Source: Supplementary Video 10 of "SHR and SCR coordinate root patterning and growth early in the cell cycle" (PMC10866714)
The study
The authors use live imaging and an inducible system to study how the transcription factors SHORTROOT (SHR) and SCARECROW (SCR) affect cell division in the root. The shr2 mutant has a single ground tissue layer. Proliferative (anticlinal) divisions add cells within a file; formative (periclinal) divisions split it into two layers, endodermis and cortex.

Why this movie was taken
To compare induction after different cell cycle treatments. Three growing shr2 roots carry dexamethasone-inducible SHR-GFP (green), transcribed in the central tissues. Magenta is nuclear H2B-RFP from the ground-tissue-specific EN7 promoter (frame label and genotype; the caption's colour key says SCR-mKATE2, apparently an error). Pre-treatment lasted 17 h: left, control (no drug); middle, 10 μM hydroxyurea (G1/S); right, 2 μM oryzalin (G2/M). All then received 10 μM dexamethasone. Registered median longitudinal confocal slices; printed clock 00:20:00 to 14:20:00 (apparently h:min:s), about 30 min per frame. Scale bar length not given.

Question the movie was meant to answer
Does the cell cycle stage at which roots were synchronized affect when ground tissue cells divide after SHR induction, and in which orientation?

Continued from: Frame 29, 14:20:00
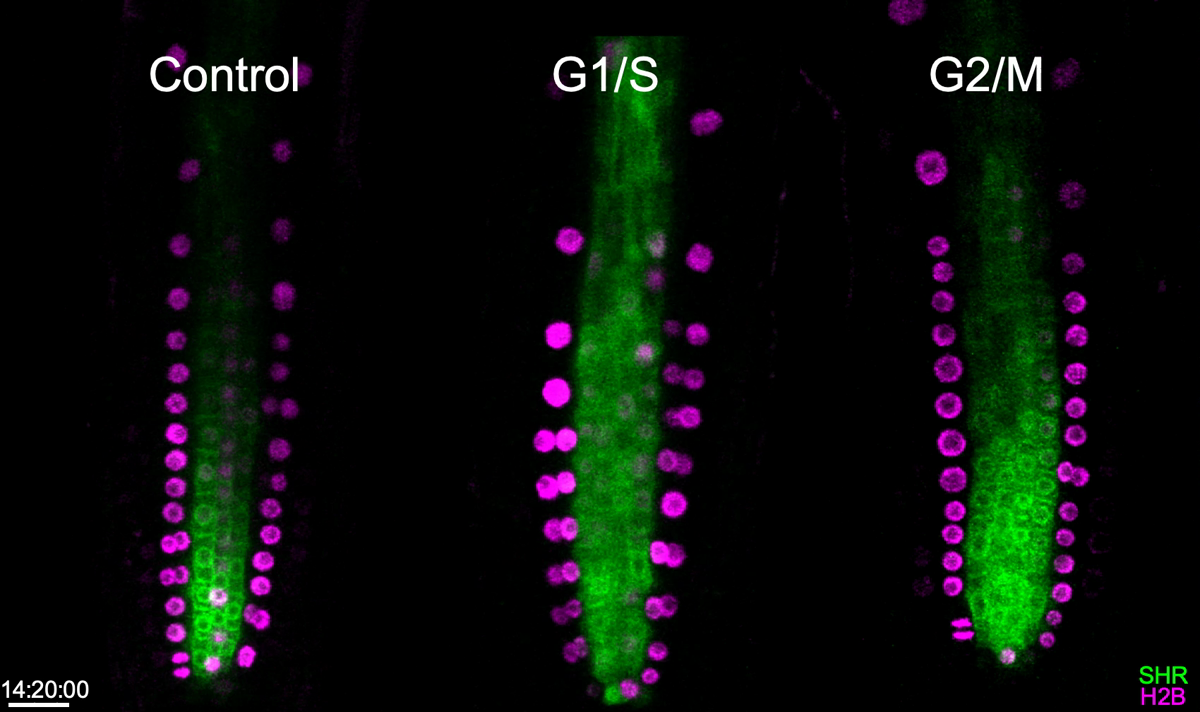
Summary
In wild-type roots, SHR moves from stele to ground tissue and, with SCR, promotes periclinal division into endodermis and cortex. These shr2 roots began with single files. Dexamethasone made SHR-GFP detectable in the stele from about 01:20 (01:50 in the oryzalin root), and faintly in ground tissue nuclei from about 02:20 (about 04:20 in the oryzalin root). Oryzalin-treated cells divided early, from a plate at 02:20 through a cluster by 04:50, along their files; working spindles imply recovery or escape from the block. Hydroxyurea-treated cells showed no mitosis until 07:20, then split side by side, with a formative wave at about 09:50. The control divided at scattered times, first anticlinally, then both ways from about 08:20 to 08:50. By 14:20 the hydroxyurea root kept paired inner and outer nuclei along much of its division zone. The likely logic is that cells already late in the cycle complete a proliferative division, whereas cells meeting SHR earlier can redirect the next one. Walls and fates were not labelled.

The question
Partly. Treatment clearly coincided with different division times and orientations. At 04:20 and 04:50 the oryzalin root divided anticlinally while the hydroxyurea root had no mitosis; at 07:50 and 09:50 the hydroxyurea root divided mainly formatively, while the oryzalin root produced only one evident formative pair. The first hydroxyurea-treated cells to split formatively had nuclear SHR-GFP for about five hours before mitosis; oryzalin-treated cells dividing at 06:50 had it for about two, and divided anticlinally. This supports SHR acting before late G2, probably around G1 or S. It does not prove the phase: no cycle reporter is present, there is one root per treatment, and drug effects and SHR dose may differ. The control and oryzalin recordings stop changing by 11:50 and 09:50, and some control frames repeat the preceding one, so control times are uncertain by about 30 min.

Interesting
First, formative division followed a faint, transient pulse of nuclear SHR-GFP. In the first hydroxyurea-treated dividers it peaked between about 04:20 and 06:20 and was lost by mitosis; afterwards most inner daughters on the first-dividing flank held SHR-GFP and outer ones did not, as at 09:50. A low, early dose may be enough, with inner daughters then retaining SHR. I am fairly confident of the pattern, less so of exact levels, because the signal is weak and compressed. Nuclear GFP quantified in raw data, over a dexamethasone dose series, would test it.

Second, response depended on position. Cells near the niche divided anticlinally at 10:20 (hydroxyurea) and 11:50 (control) despite nuclear SHR-GFP among the strongest in their files, and large hydroxyurea-treated nuclei farther from the tip stayed single. Initials may favour file renewal whatever their SHR level, and older cells may be leaving the cycle, perhaps endoreduplicating. I am moderately sure of the pattern and unsure of the cause. Lineage tracing, EdU and ploidy measurements would help.

Third, H2B-RFP became brighter in some nuclei within the stele and at the niche by 11:50, although EN7 is described as ground-tissue-specific and elsewhere serves as an endodermal marker [PMC7768756]. SHR might activate EN7 there, but leaky expression, focal shift or signal overlap could explain it; part of the control's step at 11:50 is a brightening of its ground tissue nuclei as well. My confidence is low. Uninduced roots and separate-channel z-stacks would distinguish these.

